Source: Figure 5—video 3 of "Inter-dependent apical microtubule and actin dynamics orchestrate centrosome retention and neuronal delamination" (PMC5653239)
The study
The authors film cells in living slices of chick embryo spinal cord and use drugs and other manipulations to ask what microtubules, actin and the centrosome do as newborn neurons detach from the apical (ventricular) surface.

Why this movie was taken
It is a test of the drug treatment in the slice culture. Chick neural tubes were electroporated at stage HH10-12 and later sliced; scattered cells express GFP-GPI (green), which labels the cell membrane. The slice is in medium with nocodazole (8.5 µM), a microtubule-depolymerising drug, added at the start of imaging. One green panel: maximum intensity projections of deconvolved wide-field z-stacks, stated as every 10 min; the printed clock runs from 0 to 240 min. The file has more distinct frames than that interval predicts, so some may be repeats or annotated stills. No scale bar or apical-side label is visible in the two frames seen, so orientation is unsure.

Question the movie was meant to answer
How do labelled cells, particularly any that enter division, behave over time in nocodazole at this dose?

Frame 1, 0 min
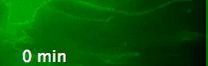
The embryonic spinal cord is a pseudostratified neuroepithelium, with each progenitor stretched between the apical (ventricular) surface and the basal side. Its nucleus travels along that length and normally reaches the apical surface for mitosis, where the cell rounds up and divides within roughly an hour or less. Newborn neurons instead move their cell bodies basally and later withdraw a thin apical process. Microtubules support nuclear movement and build the spindle.

Nocodazole prevents tubulin from assembling, so it offers an internal test: if the dose works in the slice, a cell entering mitosis should round up but fail to satisfy the spindle checkpoint, and so stay round without dividing. Actin drives much of the rounding and should be spared.

At drug addition, the labelled cells still have elongated architecture. GFP-GPI, anchored in the outer membrane, traces several long, thin, gently bending processes running out from a crowded, strongly labelled region, probably overlapping cell membranes. Short, irregular protrusions fringe that region. I see no clearly isolated, rounded mitotic cell, though haze could hide one. Which end is apical remains uncertain, and these processes could belong to progenitors or neurons. This is effectively the pre-drug baseline, since the drug has had little time to penetrate.

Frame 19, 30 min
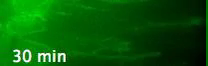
The labelled cells keep their long processes through the first half hour of nocodazole, so the drug has not caused a general collapse of the elongated shape. Most of the early change is a shift of the slice: in the first 10 minutes separate processes move the same way together, carrying some out of view and bringing others in, and the shift then slows. This is probably the tissue settling, not cells withdrawing. One process that enters view by 10 minutes keeps its bright tip at nearly the same place to 30 minutes. Another, which reaches farthest from the strongly labelled region, is present from the start as a hazy streak and by 30 minutes is a thin line ending in a small swelling, probably an apical endfoot coming into focus.

In other cells, nocodazole depolymerises dynamic microtubules within minutes, though penetration into a slice is slower and stable microtubules resist longer. Adhesion, cortical actin or surviving microtubules could therefore be holding these processes out.

Beside the strongly labelled region, GFP-GPI outlines change from a ragged fringe to a partial loop, possibly a cell body's edge, though overlap or focus could explain it. No cell has clearly rounded, so mitotic arrest remains untested.

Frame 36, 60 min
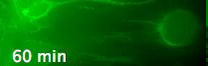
A labelled progenitor has entered mitosis in nocodazole, giving the drug test its first clear subject. At 40 minutes, two GFP-GPI outlines converge into a neck on the farthest-reaching process, the one with the swollen end, probably a cell body funnelling into its apical attachment. By 50 minutes a large, nearly spherical cell occupies that end, and it is still round and undivided at 60. Since these progenitors divide at the ventricle, this end is probably apical, and that process belonged to a progenitor rather than a neuron.

The cell body therefore reached the surface and rounded within about 10 minutes, so whatever microtubule loss had occurred did not block this last step; cortical actomyosin and osmotic swelling probably drove the rounding. Thin membrane strands on its basal-facing side, one still attached at 60 minutes, are probably its basal process and retraction fibres.

A neighbouring process behaves differently. It loses its bright tip from 40 minutes, and by 60 its visible end lies more than half a mitotic cell's diameter farther basally. It may be withdrawing, as a newborn neuron's apical process does, or its end may have left focus.

At 10–20 minutes after rounding, the mitotic cell could still be dividing normally, so arrest is not yet shown. Near the strongly labelled region, another cell body's contour has become clearer and rounder, but need not be mitotic.

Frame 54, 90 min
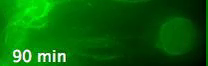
The rounded progenitor stays in mitosis without dividing, now 40–50 minutes after it rounded, which begins to point to a nocodazole block. It remains nearly spherical at 70, 80 and 90 minutes, with no elongation or cleavage furrow. In the same study's vehicle-treated slice, two labelled cells stay spherical for only about 30–50 minutes, so this one is at the late end of normal but not yet beyond it. If the drug is acting as expected, kinetochores without microtubule attachments are keeping the spindle checkpoint active and delaying anaphase, while cortical actomyosin and osmotic pressure hold the sphere.

GFP-GPI forms a crescent on the cell's basal face just after rounding and evens out around the rim by 80–90 minutes, perhaps as membrane gathered from the withdrawn cell body spreads. The basal-facing strand becomes much fainter after 60 minutes, but a thin line still runs toward the cell's basal-facing point at 70 and 80. It may be a thinned basal process. By 90 the short point lies farther around the cell, which may have turned.

In the strongly labelled region, the contour that looked rounder at 60 minutes becomes irregular and new outlines appear beside it. That argues against mitotic rounding there; these cells are probably changing shape or shifting in depth.

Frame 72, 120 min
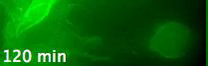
The rounded progenitor has now gone 70–80 minutes without dividing, longer than mitosis usually takes here, so a nocodazole block has become the likeliest explanation. Without a working spindle, unattached kinetochores would keep the checkpoint on and cyclin B high, holding the cell before anaphase. With no DNA or tubulin marker, that remains inference.

The cell's cortex is still active: its outline flattens on one side at 100 minutes, is nearly round again at 110, and bulges into a blunt corner on the basal-facing side at 120. None of these becomes a paired furrow, and the cell neither fragments nor re-elongates, which argues against division, death or exit without division. Uneven actomyosin tension is probable; in other cells, microtubule loss frees GEF-H1 and raises RhoA-driven contractility.

In the strongly labelled region, ragged outlines resolve into a smooth, tapering cell body by 120 minutes. Reshaping or a change of depth could explain this, but the cell is not rounding for mitosis.

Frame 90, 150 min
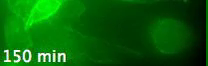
The rounded progenitor remains held in mitosis, now 100–110 minutes after rounding, which strengthens the case for a nocodazole block. The blunt corner it had at 120 minutes is largely smoothed by 130–140 without becoming a furrow, so that bulge was probably a passing imbalance in cortical tension. The cell has neither divided nor re-elongated, so it shows no sign of mitotic slippage.

The strongly labelled, tapering cell moves toward the presumed apical side, and its narrow basal-facing end moves with it. Two membrane edges pinch into a thin neck by 140 minutes, but the distance from neck tip to the far edge of the cell body hardly changes, and at 150 a faint strand continues beyond the neck. The cell is therefore probably being carried along or shifting its body while keeping a thin basal process, rather than retracting that end. Its neck may still narrow through actomyosin contraction.

Other cells still have thin processes, including a long one that is clearest at 150 minutes, so microtubule depolymerisation has not made every process collapse. Whether that one reaches the rounded cell is unclear.

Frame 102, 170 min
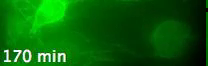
The rounded progenitor is still held in mitosis about 120–130 minutes after rounding, roughly twice the usual duration or more, so nocodazole arrest remains the best explanation. Its outline stays nearly circular through 160 and 170 minutes, apart from a small apical-facing nub at 170, with no furrow, re-elongation or fragmentation. Cortical tension and internal pressure therefore still hold the sphere, while missing spindle attachments probably keep the checkpoint active.

The strongly labelled neighbour changes shape without rounding for mitosis: its basal-facing base looks blunt at 160 minutes, then tapers again into a neck by 170 as the cell body becomes broader and more angular. A thin strand runs on from the neck and is clearest at 160, so this cell keeps a basal-side process. Fluctuating actomyosin contractility is a possible cause of the reshaping, though drift and focus also contribute.

Between the two cells, several fine, nearly parallel processes remain at 170 minutes, so thin extensions persist despite nearly three hours in the drug.

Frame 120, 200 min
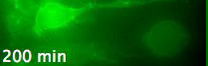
The rounded progenitor is still held before division at 200 minutes, about 150–160 minutes after rounding, so a nocodazole block is now hard to mistake for a merely slow mitosis. From 180 minutes its outline is drawn into small points at opposite ends, facing basally and apically, and it is now about 1.2 times longer than wide along that axis. The points are probably remaining attachments or retraction fibres pulling on the stiff cortex; with no midline furrow, they do not suggest division.

The strongly labelled neighbour now shows its shape better: its cell body tapers toward the presumed apical side into a long, thin process, fully traceable from the cell by 200 minutes. Much of that process probably came into view as the cell shifted, rather than growing in 30 minutes. It is therefore an elongated interphase progenitor or newborn neuron, and GFP-GPI cannot say which. Bright beads along the process may be membrane swellings, but the vehicle-treated slice also shows a bright bead on a thin process, so they need not reflect microtubule loss. Nocodazole has not collapsed this process.

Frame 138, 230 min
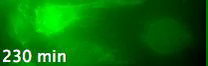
The rounded progenitor remains held in mitosis about 180–190 minutes after rounding, with no furrow or fragmentation at 210, 220 or 230 minutes. Nocodazole arrest is still the best explanation: the cell can hold its cortex but cannot complete division. It is no longer a sphere, though. The points facing basally and apically persist and its outline is now about 1.2–1.3 times longer than wide along that axis, with little change in width. Attachments pulling on a softening cortex could do this; the earliest stage of leaving mitosis is possible but less likely while the body stays so broad. Its GFP-GPI outline is fainter, probably from bleaching or focus.

The strongly labelled neighbour keeps remodelling its edge. Its short tail on the side away from the process draws in by 210–220 minutes. On the presumed apical side, a fine spike forks from the same taper as the long process at 210, is clearest at 220 and is almost lost by 230, as the cell body becomes fuller. Actin-driven protrusion and contraction could do this without microtubules, though depth changes contribute.

The shared taper at 210 supports the long process belonging to this cell, although the join is hard to follow at 220. Its beads disappear after 200 minutes, weakening the idea of lasting swellings.

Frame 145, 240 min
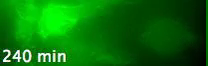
The rounded progenitor ends the movie still held in mitosis, 190–200 minutes after it rounded, without furrowing, dividing or breaking up. This is the outcome expected if nocodazole at this dose reaches the cell and denies it a working spindle, so the checkpoint never releases anaphase. In the study's vehicle-treated slice, two labelled cells lost their spherical shape after about 30–50 minutes. In zebrafish retina, another microtubule-depolymerising drug also arrests progenitors in mitosis at the apical side (PMC2791877). Here the faint GFP-GPI outline is now lemon-shaped, about 1.3 times longer than wide, with a more drawn-out apical-facing point, probably an attachment pulling on the cortex. The evidence remains one cell, without a tubulin or DNA marker, so early slippage cannot be ruled out.

The strongly labelled cell and its basal-side neighbour both move toward the presumed apical side by 240 minutes, while the rounded cell hardly moves. Because they move together, local tissue shift is likelier than independent nuclear migration. The strongly labelled cell also gains a small corner, and the neighbour loses its pointed end, so edges may still be remodelling. The long process beside them is less distinct, but a depth change could explain this without retraction.

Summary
Spinal cord progenitors span the neuroepithelium and bring their cell bodies to the apical surface to divide. Rounding relies largely on cortical actomyosin and internal pressure, while the spindle needs microtubules. At 0 minutes in nocodazole, GFP-GPI traces long, thin processes and no clearly rounded cell. The slice shifts mostly in the first 10 minutes. At 40 minutes, membrane outlines converge on a presumed apical attachment, and by 50 a progenitor has rounded there, with a basal-facing strand still attached at 60 and fainter afterwards. The cell then stays undivided to 240 minutes. A passing bulge at 120 never becomes a furrow. From 180, points facing basally and apically draw the outline out, until it is lemon-shaped and about 1.3 times longer than wide. The checkpoint, kept on by unattached kinetochores, probably holds it before anaphase. The visible end of one neighbouring process falls back basally between 30 and 60 minutes, by withdrawal or loss of focus. The strongly labelled neighbour keeps changing shape without mitotic rounding, partly through tissue shift and depth. Other thin processes persist for hours, so nocodazole does not cause general collapse.

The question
The movie answers this partly. The one labelled cell that clearly enters mitosis rounds by 50 minutes and remains undivided to 240, about 190–200 minutes. In the study's vehicle-treated slice, two labelled cells stay spherical for only about 30–50 minutes. The 60, 150, 200 and 240 minute frames show no furrowing or fragmentation, so prolonged mitotic arrest is the best reading, and it supports the dose being active in the slice. Non-mitotic cells mostly keep processes and remodel their edges. With one treated cell and no tubulin or DNA marker, the movie does not directly show microtubule loss or spindle failure. The late lengthening leaves early slippage possible, and fate after 240 minutes is unknown.

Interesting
1. The progenitor completes its final apical approach and rounds after 40–50 minutes in nocodazole. In zebrafish retina, directed apical nuclear migration before mitosis continues without microtubules, although a related drug needed about two hours to take full effect (PMC2791877). Actomyosin might therefore suffice here, or enough microtubules might have survived. The rounding is clear, but its independence from microtubules is uncertain. Imaging EB3 comets with a nuclear marker, with and without myosin inhibition, would test this.

2. The arrested cell is drawn out along its apicobasal axis from 180 minutes, having been as long as wide at 100–110. A basal-facing point also appears at times earlier. Apical junctions and a basal process or retraction fibres may keep pulling on it, preserving its polarity during arrest, or it may be starting to leave mitosis. I am moderately sure of the shape, but not of its cause, since fading and focus blur the outline. Labelled ZO-1, a cyclin B reporter and laser cutting of the attachments would help.

3. Thin processes outlast hours of drug while a nearby cell body remodels, and in the study's other nocodazole movie a labelled cell keeps its long process to 240 minutes. Stable microtubules, actin or adhesion could support them. Persistence is fairly secure for processes as a group, but not for any one traced throughout here. Staining for acetylated tubulin, and adding an actin inhibitor, would separate these supports.

